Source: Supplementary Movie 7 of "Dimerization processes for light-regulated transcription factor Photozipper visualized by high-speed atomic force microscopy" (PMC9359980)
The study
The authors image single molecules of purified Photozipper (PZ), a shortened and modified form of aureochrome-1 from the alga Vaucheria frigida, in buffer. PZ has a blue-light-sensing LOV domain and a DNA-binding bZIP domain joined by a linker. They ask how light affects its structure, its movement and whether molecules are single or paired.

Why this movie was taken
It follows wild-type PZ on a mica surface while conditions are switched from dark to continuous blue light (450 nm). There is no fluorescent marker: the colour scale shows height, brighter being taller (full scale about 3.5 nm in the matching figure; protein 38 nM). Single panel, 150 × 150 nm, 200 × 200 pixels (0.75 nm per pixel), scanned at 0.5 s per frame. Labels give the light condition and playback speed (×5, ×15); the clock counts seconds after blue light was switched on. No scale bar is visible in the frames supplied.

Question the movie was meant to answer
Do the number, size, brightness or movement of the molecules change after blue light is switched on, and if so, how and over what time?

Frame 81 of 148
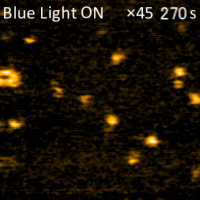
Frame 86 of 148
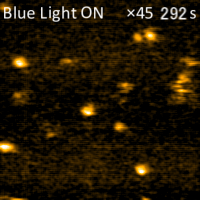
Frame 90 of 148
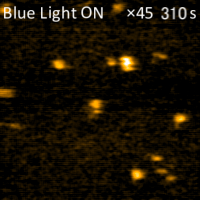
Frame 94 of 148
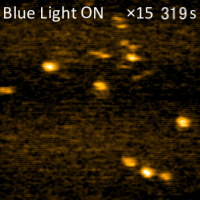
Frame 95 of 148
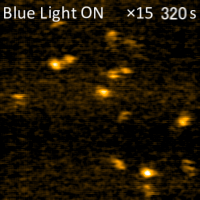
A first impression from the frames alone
Tall, compact molecules become commoner only about 4.5 minutes after blue light is switched on. Seen: scans up to about 247 s hold roughly three to five tall particles. From 265 to 270 s they hold six to eight or more, and the level stays raised to 400 s. Known: the flavin-cysteine bond forms in microseconds to milliseconds, so photochemistry cannot set this delay. Inference: a slower step is limiting, such as partner meeting at 38 nM, dimers accumulating on mica, or slow adsorption unrelated to light. The abrupt step, rather than a gradual rise, is not explained by the background.

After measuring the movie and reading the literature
Protein in view doubles late in blue light
In the only dark-to-light movie, tall light-sensor molecules stay few for about 260 seconds of blue light and then roughly double, together with the total protein in view; whether light causes this delayed jump is untested, and pairing of molecules already in view cannot account for all of it.

Three tests this finding needs cannot be run: a second transition movie, an equally long dark-only run, and a concentration series. What follows describes 1 of 1 dark-to-light movies.

Photozipper molecules pair in blue light. The first reader saw that tall, compact molecules, likely pairs, become common only about 4.5 minutes after the light goes on. That is what the pixels show. About 2.7 tall particles are in view at 200-262 s and about 6.7 at 262-290 s, with no trend before. The clock is continuous, no frames repeat, planted particles are recovered, and a 1.35-fold gain cannot imitate the jump.

Is it chance? The answer depends on how long molecules linger. With long residence, up to a quarter of simulated smooth rises look as step-like; with 5 s residence, fewer than 1% do. Before the jump, counts 4.5 s apart are uncorrelated, so chance is unlikely, though the paper's 86 s dimer lifetime pulls the other way.

The jump is not just pairing. Summed height doubles, whereas pairing of molecules already in view could add at most 1.3-fold by the paper's volumes. Simulated smearing of fast monomers hides at most 8%. Extra molecules therefore seem to have come into view. That is inference; so is any link to light. The mica had been rinsed, so their source is unknown. A shifted scan area is not excluded.

Some measurements point elsewhere. The imaging changed at 220 s, with smoother scan lines and tails on particles. Tall counts did not respond then, or when it reverted near 373 s, but faint objects may have (p=0.07). A second jump in all objects occurs near 358 s. A dark movie also jumps, 3.5 to 6.4, although about half could be a change in its imaging.

The paper reports a slow rise and ascribes it to low concentration. Its curves are gradual, from three runs and two light cycles, but they are ratios, and its model holds total protein constant. They neither show nor exclude a change in density. The nearest known case I opened is cytochrome c on an electrode, where sparse adsorption gave way to rapid cooperative filling several minutes after injection.

I keep this: in one movie, absolute density jumps late. The cause is untested, and a general 4.5-minute delay in light-driven pairing is not supported. The cheapest check is to plot absolute counts and total volume in the authors' three existing runs.

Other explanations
1. Ordinary slow dimerisation, with the step being sampling fluctuation in one small field: about 17%. For: 86 s light dimer lifetime and step-like simulations with long residence. Against: uncorrelated, sub-Poisson counts before the step and doubled summed height.

2. Scan area moved or drifted onto denser mica: about 10%. For: only 1-2 particles matched across each scan pair around 260-270 s, so continuity cannot be proved; new particles are mostly at the top and right. Against: no rigid shift beats chance at the step, but the same is true of most pairs, so this test is weak.

3. Imaging condition or tip force: about 13%. For: background correlation steps at 220 s (0.55 to 0.61), tails grow (0.81 at 100-200 s to 1.71 at 200-262 s), all objects rise slightly across 220 s (4.1 to 5.6, p=0.07), and HS-AFM tips can suppress binding (PMC7496922). Against: tall count unchanged across 220 s (2.55 vs 2.7) and when texture reverts at about 373 s (7.15 vs 7.5).

4. Delayed cooperative switch intrinsic to the protein: about 4%. For: flat then step, including my dimer fraction (0.40 to 0.74 at one volume cut). Against: paper's average and cycles; no replicate.

5. Splice, duplicate or display gain: about 1%.

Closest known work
PMC9359980 (source, opened): same protein and movie; slow dimerisation limited by concentration. Differs: smooth normalised ratio from time zero, no absolute counts.

PMC4324961 (opened): cytochrome c on an electrode by HS-AFM: first adsorption about 340 s after injection, sparse and transient to 430 s, then rapid cooperative accumulation to about 490 s. Same kind of lag then rapid filling in a small field; differs in protein, surface, trigger and near-full coverage. Nearest known for the jump.

PMC7496922 (opened): scanning tip suppresses binding, dependent on line rate and set point. Relevant to the imaging rival.

PMC8184817 (opened): Photozipper monomer-dimer shift in solution; passages read contain no surface time course.

PMC11324726 (search abstract only, not opened): LOV2 dimerises within milliseconds.

Left as new: only that in this one movie absolute density jumps late, which a normalised ratio does not show.

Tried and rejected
My first draft put the jump down mostly to chance; the pre-step autocorrelation test went against that and I withdrew it. I also leaned on the dark Video 5 jump; its noise rises and gain correction removes about half, so it is weaker evidence than I first said.

Rejected: duplicates or clock break; threshold choice; simple gain; sudden immobilisation at the step, since 4.5 s persistence is 0.20 before and 0.26, 0.21 after, rising to 0.43-0.59 only past 316 s.

Inconclusive: rigid-shift search for a moved field; dimer fraction by volume, which depends on the cut (dark 0.29-0.67) and never reproduced the paper's gradual curve. Fig. 4a stills were judged by eye only.

